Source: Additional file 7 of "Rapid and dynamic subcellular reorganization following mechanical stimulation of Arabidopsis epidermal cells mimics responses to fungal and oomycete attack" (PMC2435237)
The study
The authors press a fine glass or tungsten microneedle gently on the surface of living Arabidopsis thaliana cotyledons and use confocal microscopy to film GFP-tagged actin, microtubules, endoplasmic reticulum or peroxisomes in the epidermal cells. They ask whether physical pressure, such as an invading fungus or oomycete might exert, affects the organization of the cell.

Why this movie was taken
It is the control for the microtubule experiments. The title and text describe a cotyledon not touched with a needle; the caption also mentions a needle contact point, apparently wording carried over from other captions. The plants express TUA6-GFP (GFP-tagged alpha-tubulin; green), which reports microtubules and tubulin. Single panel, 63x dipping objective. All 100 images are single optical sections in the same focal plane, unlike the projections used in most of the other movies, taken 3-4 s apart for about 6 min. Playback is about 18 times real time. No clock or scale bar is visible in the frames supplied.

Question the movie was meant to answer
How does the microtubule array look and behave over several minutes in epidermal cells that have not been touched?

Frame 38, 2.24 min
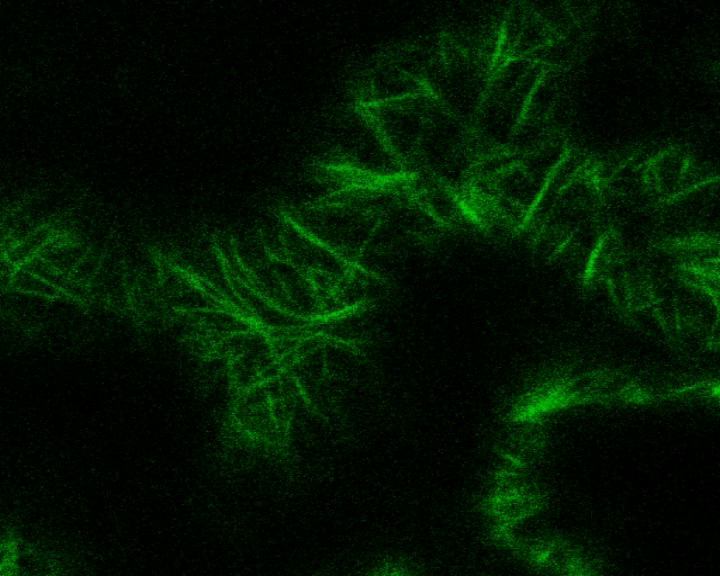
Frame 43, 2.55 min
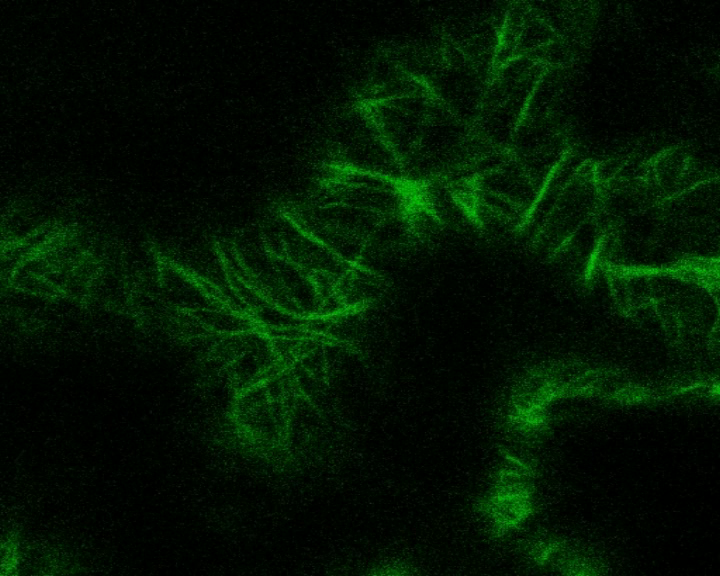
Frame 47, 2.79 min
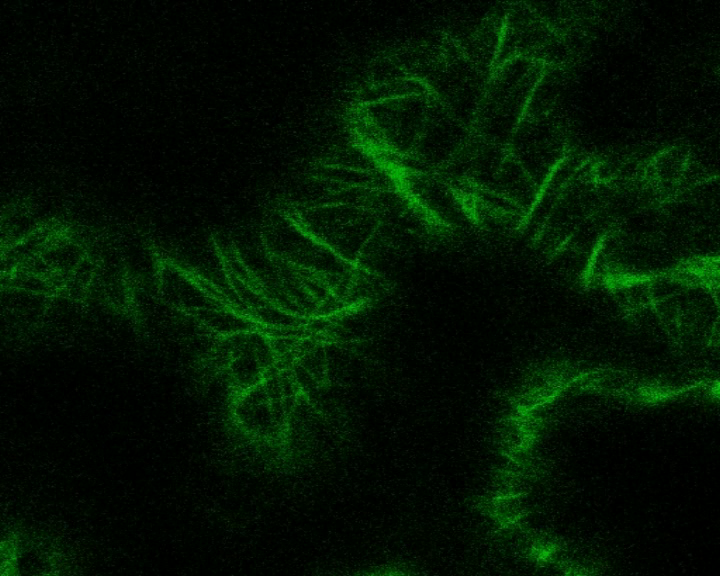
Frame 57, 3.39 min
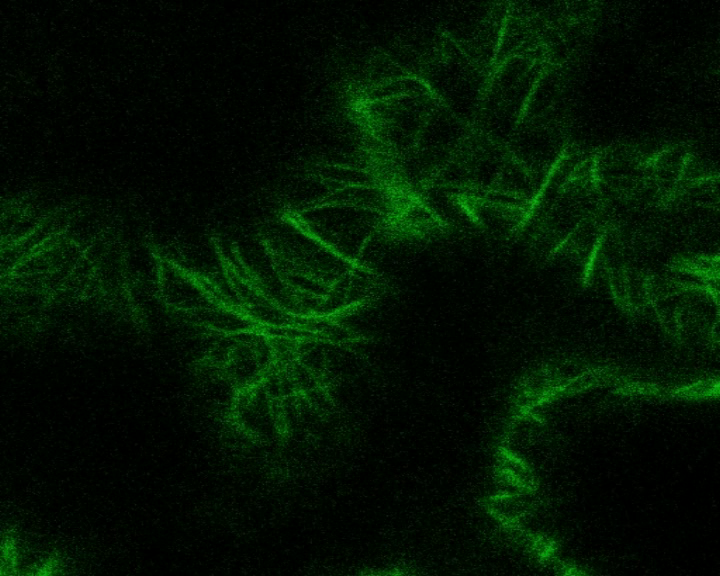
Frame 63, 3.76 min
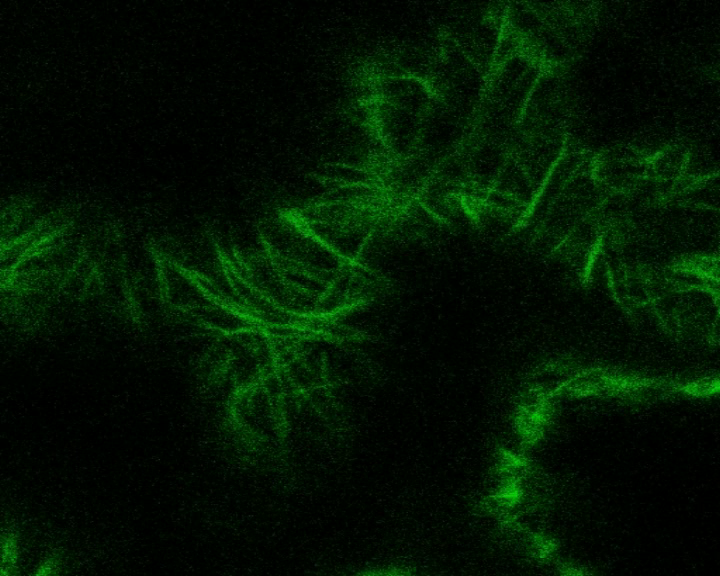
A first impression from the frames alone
A lasting bright convergence forms in an untouched cell. Seen: a single short oblique filament at the start becomes a V near 2.4-2.6 min and a bright wedge by about 2.9 min. Between 4.8 and 5.2 min an upright strand rises from the wedge into the lobe. The wedge stays conspicuous to 6.00 min, far longer than the streaming pools, which change within seconds. My summary said foci were brief and that no lasting local gain occurred here; this site qualifies that. Inference: several microtubules share or reach one margin site, by local nucleation, bundling or cortical capture, with streaming tubulin adding signal. It matters because lasting local TUA6-GFP gain is what would be read as a touch response. Slow focus drift could also contribute.

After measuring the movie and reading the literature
Microtubule fan at a cell edge brightens, stays
At one spot in one untouched leaf-surface cell, a faint fan of microtubules that already met at the cell edge became about 1.7 times brighter just above its meeting point and stayed so for over four minutes, while the meeting point itself did not brighten; the cause is untested.

What cannot be settled comes first. This is one site in one cell in the paper's only untouched microtubule movie, filmed in one plane and one colour. Whether the brightening is more microtubules, bundling, diffuse tubulin or a focus change is untested.

Pavement cells carry microtubules under the outer wall that often fan out from the cell edge. The first reader saw one such place, at a concave margin, become a lasting bright wedge.

The lasting gain is real. After correcting an 8-10 px drift, a window just above the meeting point rises from about 66 to 114 units and stays high. A step at frame 25 (1.45 min) fits better than a ramp. Of 150 margin windows, 6 pass a strict lasting-gain test and 4 a matching loss test; the window on the wedge is the highest. Saturation, bleaching and spliced frames do not explain it. It holds in 16 later frames with low local background: 78 units above background against 38 early.

Several measurements cut the claim down. Two faint upright strands already meet the oblique filament's foot in frames 1-9, so the fan is not new. The meeting point does not brighten (1.01x), and its fine-filament signal falls. Counting fine filaments only, 23 of 150 margin windows gain as much. Background also rises. The later upright strand is a return or replacement of an earlier line.

Ordinary turnover or bundling in an existing fan fits best, at about 0.55. Across the field gains and losses are nearly equal (3609 and 3303 px). A small focus or tilt change is a serious rival, at about 0.27: the lower lobe's edge recedes 29 px, the margin recedes at 3 of 7 positions, and the foot weakens while the strands above it brighten. The abrupt timing, steady widths of the foot and outer filament, and steady sharpness argue against it, but cannot exclude it. Nucleation or capture at the foot is not supported.

The passages read in the source call the control framework stable, with diffuse strands beneath, and do not mention this site; none of the figures opened follows an untouched microtubule array over time. Microtubules coalescing at cotyledon indentations are already described (PMC3042916), and bundling there over hours too (PMC3985187). One minute-scale trace is left as new. Its use is as a caution: in this one case a 1.7-fold local TUA6-GFP gain lasting over four minutes appeared without visible touch, in filaments and unlike the diffuse needle cloud.

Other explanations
Focus or tilt change, about 0.27. For: steady y drift; lower-lobe edge recedes from y 463 to 434, and the margin also recedes at 3 of 7 positions (x420 247 to 220; x490 238 to 224; x530 252 to 239); apex fine-filament signal falls as the strands above rise, as an outward plane shift could give; the upper oblique filament's width is unsteady (6 to 14 px). Against: a step fits better than a ramp; margin is steady or slightly lower at 4 of 7 positions; foot width about 9-12 px and outer-filament width 6-7 px hold; whole-field fine/medium ratio 0.53-0.56, though that is insensitive to a small local tilt.
Diffuse tubulin alone, about 0.12. For: a pool crosses in frames 20-40 and background stays up. Against: gain holds in low-background frames; other pools rise and fall (y195,x410: 66 to 144 to 58).
Nucleation or capture at the foot, about 0.05. For: shared foot. Against: fan pre-exists, apex does not gain, no growing ends were tracked.
Touch response, about 0.01: no needle or shadow seen; needle clouds in files 5 and 6 are diffuse.

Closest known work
Nearest: PMC3042916 (opened at passages), Arabidopsis cotyledon pavement cells. Same: many microtubules 'coalesced at or emanated from an indentation'; bundle domains persist for days while the overlying network reorganizes. Differs: images days apart, bundle lifetime 'not measured'. Left as new: one minute-scale brightness trace of one fan.
PMC3985187 (opened at passages): bundling persists at indenting regions, with anisotropy maintained after 3 h. Differs: alignment, not brightness at one convergence.
PMC2435237 (source, opened): diffuse strands in this movie, not this site.
PMC9785140 (abstract only): radial arrays from anticlinal bundles in Magnolia.

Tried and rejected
In-plane drift: rejected by registered and drift-following windows (67.5 to 118.5). Saturation: maximum 227. Bleaching or global gain: mean 20.8-22.6. Repeated or spliced frames: differences steady, 6.8-7.5. Start from a single filament: rejected. Gain at the apex: rejected. Unusual filament gain: rejected, 23 of 150 margin windows match it. Pool passage as a general cause: weak. Focus change: not rejected. Files 5 and 6 scan: no rate quoted, two segments inflated (10%, 17%) and cause unchecked.

